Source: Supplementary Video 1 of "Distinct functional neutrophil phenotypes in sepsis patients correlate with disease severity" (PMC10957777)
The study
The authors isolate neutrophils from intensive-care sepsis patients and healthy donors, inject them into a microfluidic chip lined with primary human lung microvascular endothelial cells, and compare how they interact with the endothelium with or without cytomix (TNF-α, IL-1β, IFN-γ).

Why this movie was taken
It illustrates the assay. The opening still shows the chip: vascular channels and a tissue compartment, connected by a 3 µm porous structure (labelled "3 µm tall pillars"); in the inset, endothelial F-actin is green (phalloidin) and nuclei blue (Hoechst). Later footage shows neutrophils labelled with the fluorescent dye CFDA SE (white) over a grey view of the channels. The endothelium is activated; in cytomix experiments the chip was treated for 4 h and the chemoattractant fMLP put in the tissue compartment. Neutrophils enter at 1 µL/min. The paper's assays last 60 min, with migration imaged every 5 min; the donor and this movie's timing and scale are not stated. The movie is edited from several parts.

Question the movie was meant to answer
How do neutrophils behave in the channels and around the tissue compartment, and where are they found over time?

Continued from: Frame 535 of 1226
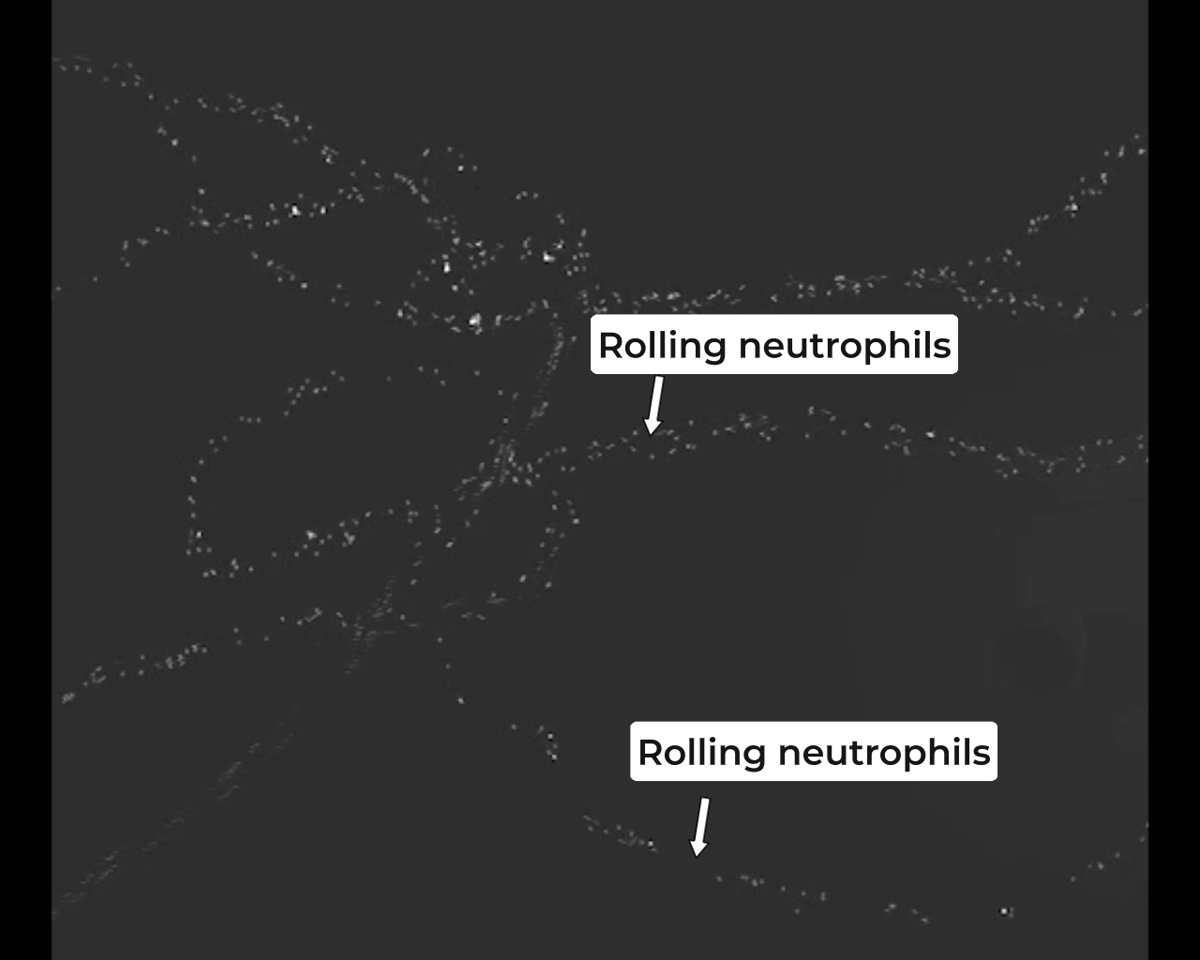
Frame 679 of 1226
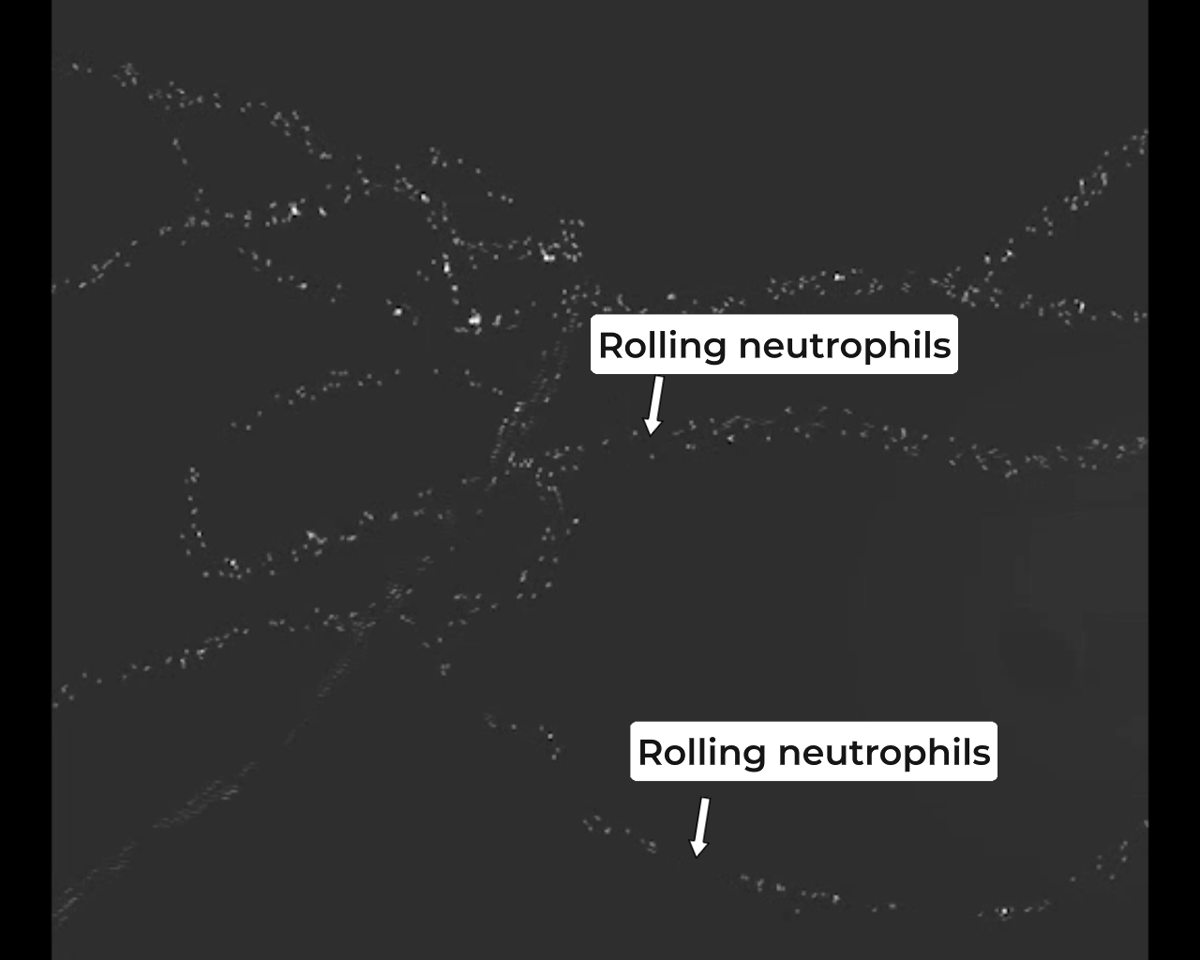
Neutrophils now arrest one after another while others keep moving past, so the held population grows steadily. About 40 new spots become fixed across the network and only about ten are lost, taking the total from roughly 150 to 180. In the lower flanking channel several cells creep in from the central junction, slow gradually and stop; the upper channel gains a few in the same way. Gradual slowing before a halt is what rolling would look like as chemokines shift β2 integrins towards high affinity, a known sequence (PMC8417109), though a falling local flow speed along the branch could contribute.

In the lower branch of the small loops, a spot close to the older clump roughly doubles in brightness and stays so, probably because another neutrophil has joined one already held. The large curved loop keeps many fixed cells, with others drifting slowly between them.

Most cells in both labelled channels still travel on, so arrest is the fate of a minority at any moment, but holds are seldom undone. No neutrophil is evident inside the tissue compartment, so neither rolling nor arrest has yet led to a visible crossing.

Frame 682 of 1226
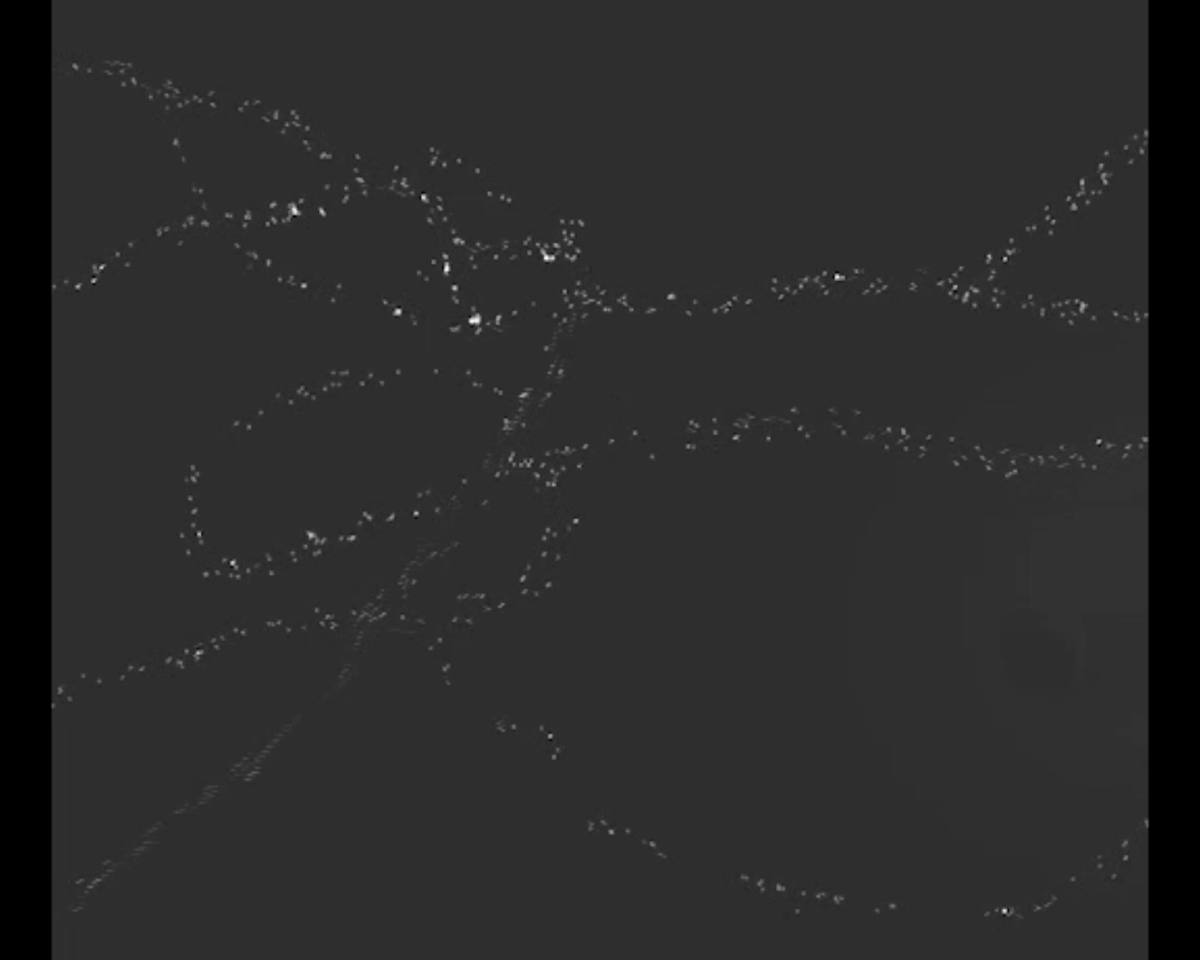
Neutrophils in the two channels beside the tissue compartment move at mixed speeds, even among neighbours. In the upper channel several compact cells keep their exact places while others, notably along its outer side, take a small step away from the central junction. The lower channel shows the same mix, with the fixed bright cell unmoved. Selectin bonds forming and breaking could produce this stop-and-go pattern, and uniform slow drift now looks less likely. However, cells at different distances from the wall would also travel at different speeds, and so short a pause does not prove arrest.

Fast delivery continues in the inlet, where the streaks are completely rearranged. The recent capture in the small-loop cluster and the older bright spots hold, with no clear new one. The part of the tissue compartment that the lower label had covered is also free of evident neutrophils, so no crossing was hidden there.

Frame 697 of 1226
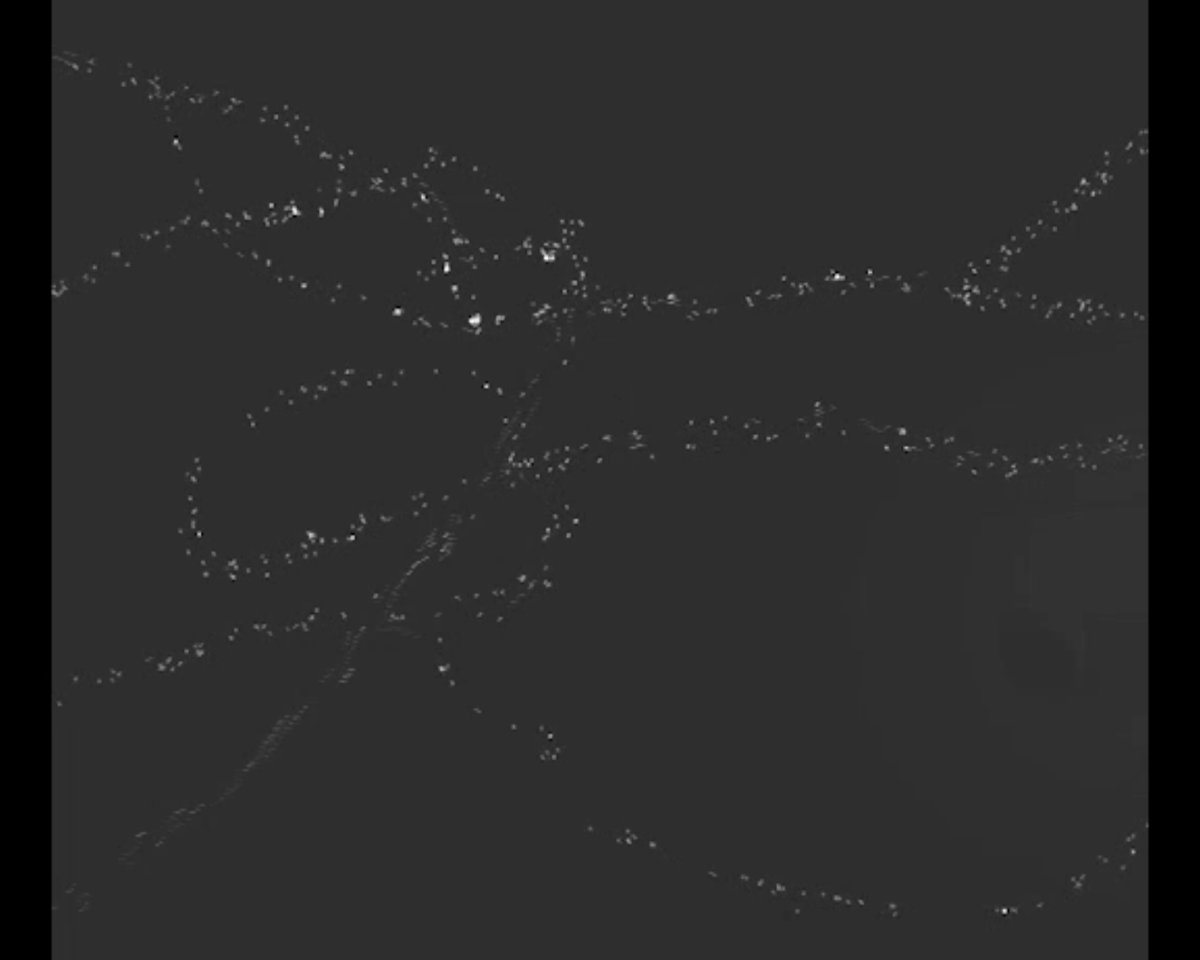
Neutrophils slow sharply as they leave the fast stream. Bunches cross the inlet and connecting branch as streaks, but where that branch divides at the small-loop cluster, several become compact spots. Splitting the flow probably lowers velocity and wall shear there, giving selectins more time to engage. A short row of compact cells at the mouth of the upper flanking channel also stays put while streaked cells sweep past. In other studies of branched vascular networks, leukocytes adhere preferentially near bifurcations. Integrin adhesion could explain this row, but so could slow recirculating flow.

In the flanking channels, other cells move onward, and new ones enter the lower channel past its fixed bright cell, so rolling or slow transport is still mostly transient. The recent capture and older bright spots in the small loops hold without obvious growth. The tissue compartment still contains no evident neutrophils, so no crossing is shown.

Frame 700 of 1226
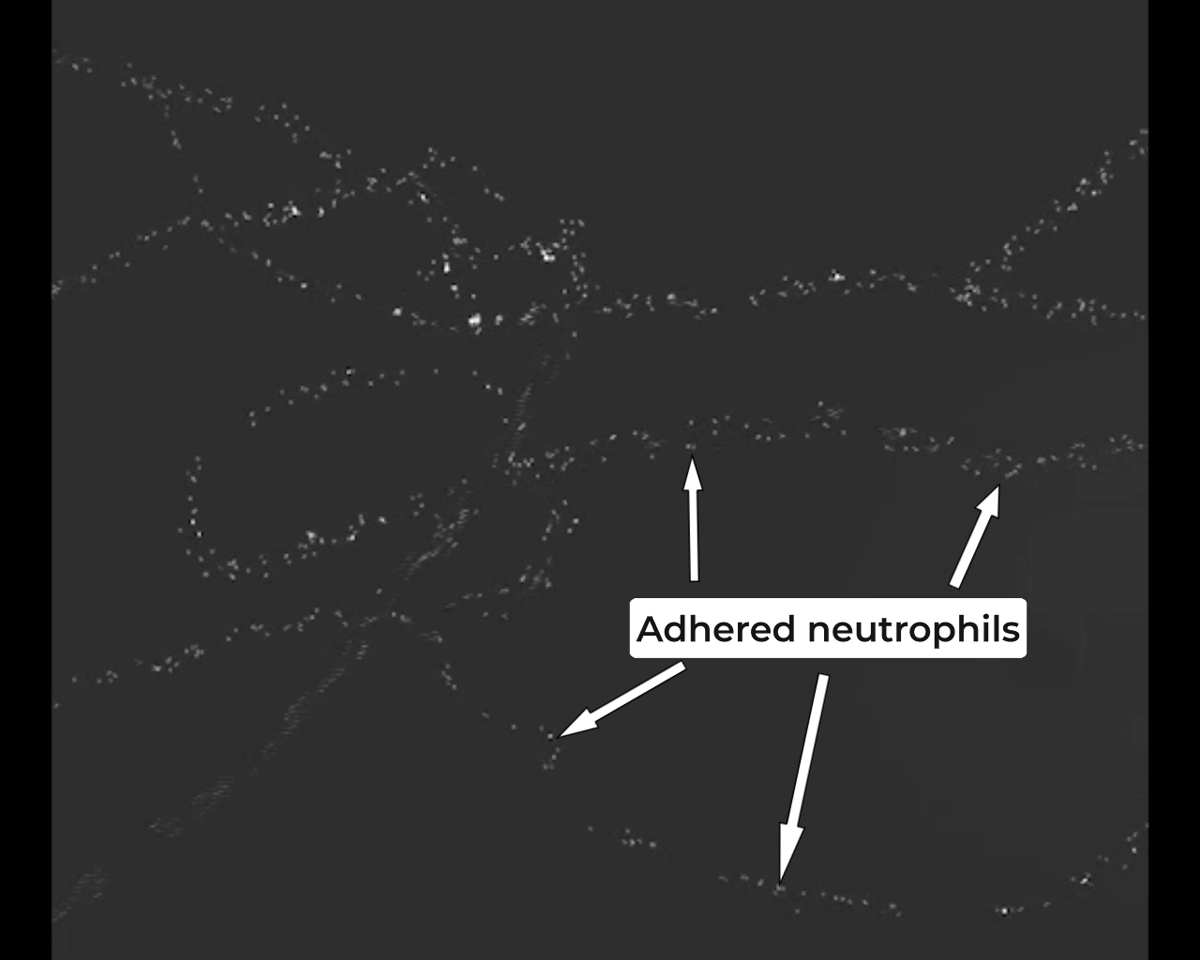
Some neutrophils beside the tissue compartment are now identified by the authors as adhered to the endothelium. The four marked sites, two in the upper flanking channel and two in the lower, hold ordinary compact cells that keep their positions, while some neighbours take small steps along the channel and the inlet streaks are completely rearranged. This interval is too short to prove arrest, but cells at these sites were already in place well before the labels appeared, and at one site in each channel a cell had been seen to creep in and stop. In known recruitment, endothelial chemokines such as IL-8 activate β2 integrins (LFA-1 and Mac-1), which bind ICAM-1 strongly enough to resist flow.

The marked cells lie along the compartment-facing side of their channels, where fMLP leaking through the pillars could help activate integrins. In mouse muscle venules, bathing the tissue in fMLP raises leukocyte adhesion and lowers rolling (PMC2217554). Four chosen examples cannot show a preference, however. No neutrophil is evident in the uncovered part of the compartment, so this is adhesion without visible crossing.

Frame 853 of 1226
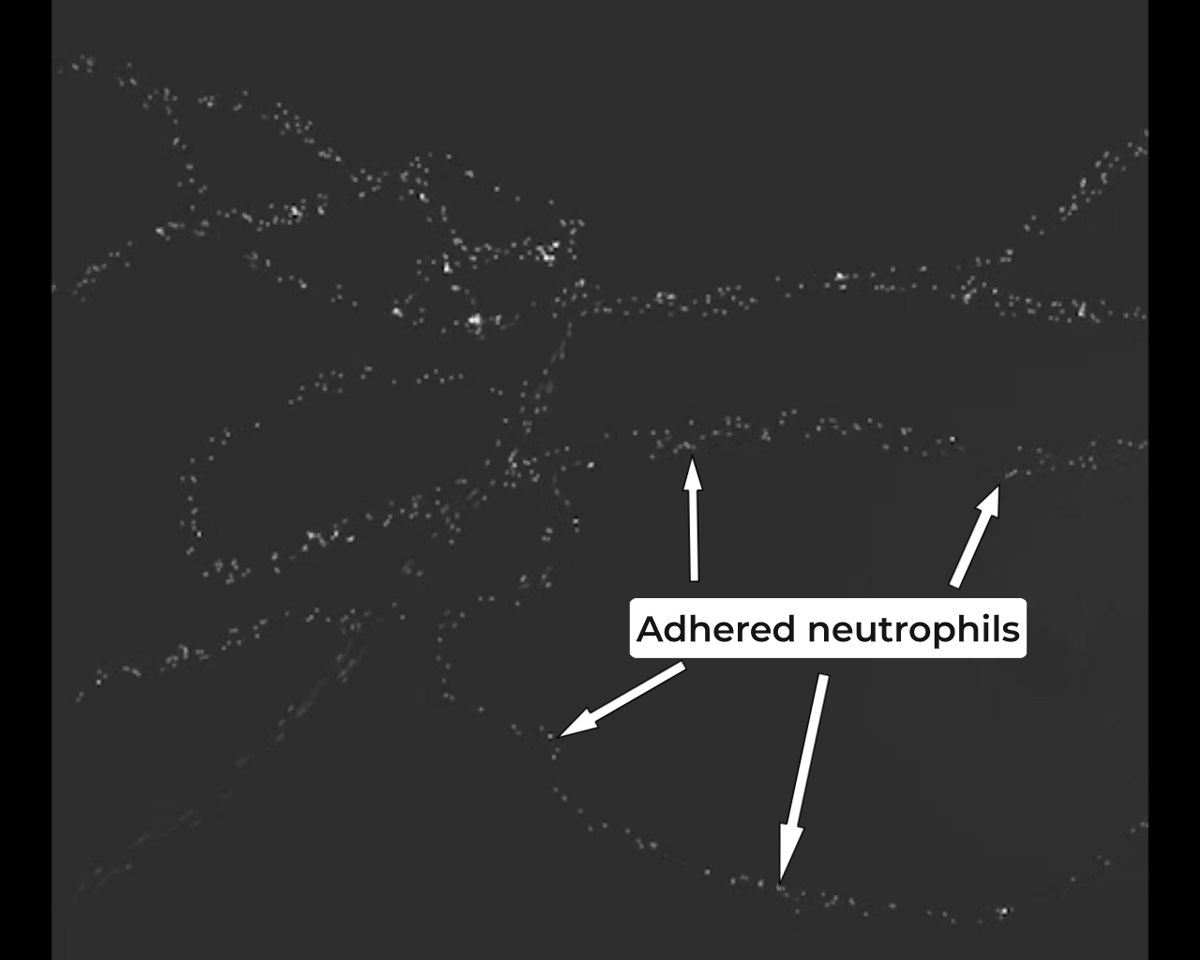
The marked neutrophils in the channels flanking the tissue compartment are firmly held, because compact cells persist without a break at all four sites while most neighbours are replaced. Rolling cells would have moved on; this long, unbroken hold favours integrin adhesion, probably LFA-1 and Mac-1 on ICAM-1, although the dye cannot exclude local trapping.

More neutrophils join them. Held spots across the network rise from about 185 to 210, with very few released, and at least five cells in the flanking channels creep along and then stop, including a bright one in the lower channel that had rolled a long way. The bright cells in the small loops also hold, without clear growth.

Inlet supply comes in bunches, but neutrophils in the connecting branch and the upper flanking channel keep about the same pace, so growing adhesion is not explained by an overall fall in flow.

No neutrophil is evident in the uncovered tissue compartment. The marked cells show no clear crawling towards the pillars, so adhesion has not visibly progressed to crossing.

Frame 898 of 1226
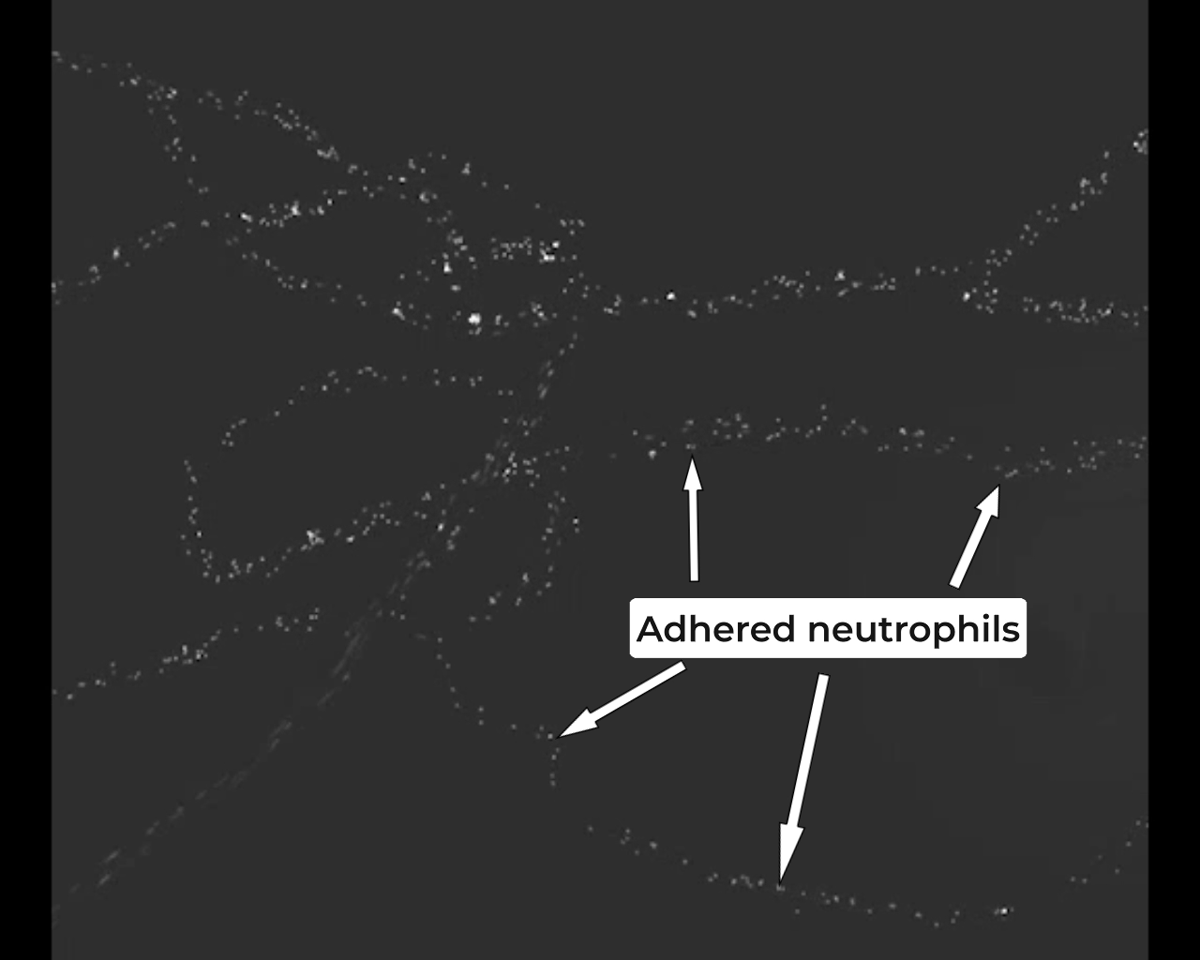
The firmly held neutrophils stay put while others travel past, so rolling and adhesion now run side by side in one vessel. In the upper flanking channel, a bright cell can be followed from the mouth in small, fairly even steps along the compartment-facing side, towards the first marked pair, which does not move. This steady creep, a little under a cell diameter every three frames, fits selectin-mediated rolling. It is also about the typical pace of the moving cells in this channel, so slow transport near the wall remains the alternative; the cell has not visibly arrested.

All four marked sites remain occupied as neighbours are exchanged and gaps shift. Streaked cells fill the inlet and connecting branch throughout, so the marked cells resist a flow that is still running, probably through β2 integrins, although shear beside them is unknown.

Across the network the number of held cells barely changes over this shorter interval, with a few gained and a few released. No neutrophil is evident in the uncovered tissue compartment, and none visibly enters the pillars.

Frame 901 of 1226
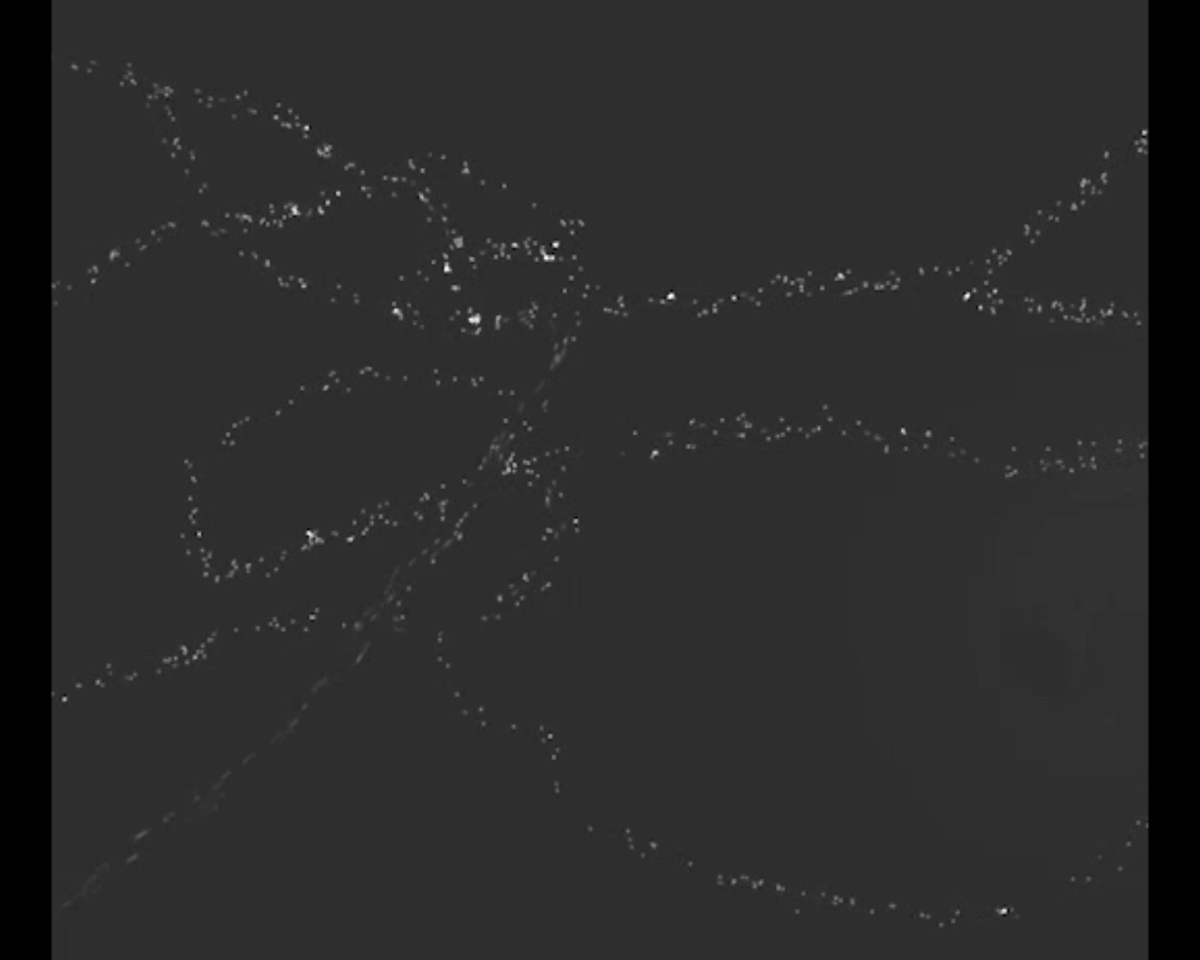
Neutrophils in the upper flanking channel still sort into held and creeping cells over this very short interval. The pair at the first marked site keeps its exact place while the bright cell behind it edges slightly closer, and several neighbours farther along take larger steps away from the central junction. Such differences within one channel fit integrin-held cells beside selectin-supported rollers, though distance from the wall also affects speed.

At the second upper site, the short row of held cells keeps its place as other cells pass close by. The same row has been there without a break, so its lasting occupancy reflects cells that stay rather than cells replacing one another. Inlet streaks are again completely rearranged, so fast delivery continues.

With the label gone, the part of the tissue compartment it covered also shows no evident neutrophils. Adhesion has therefore not led to a visible crossing, although a few dim cells could be missed at this resolution.

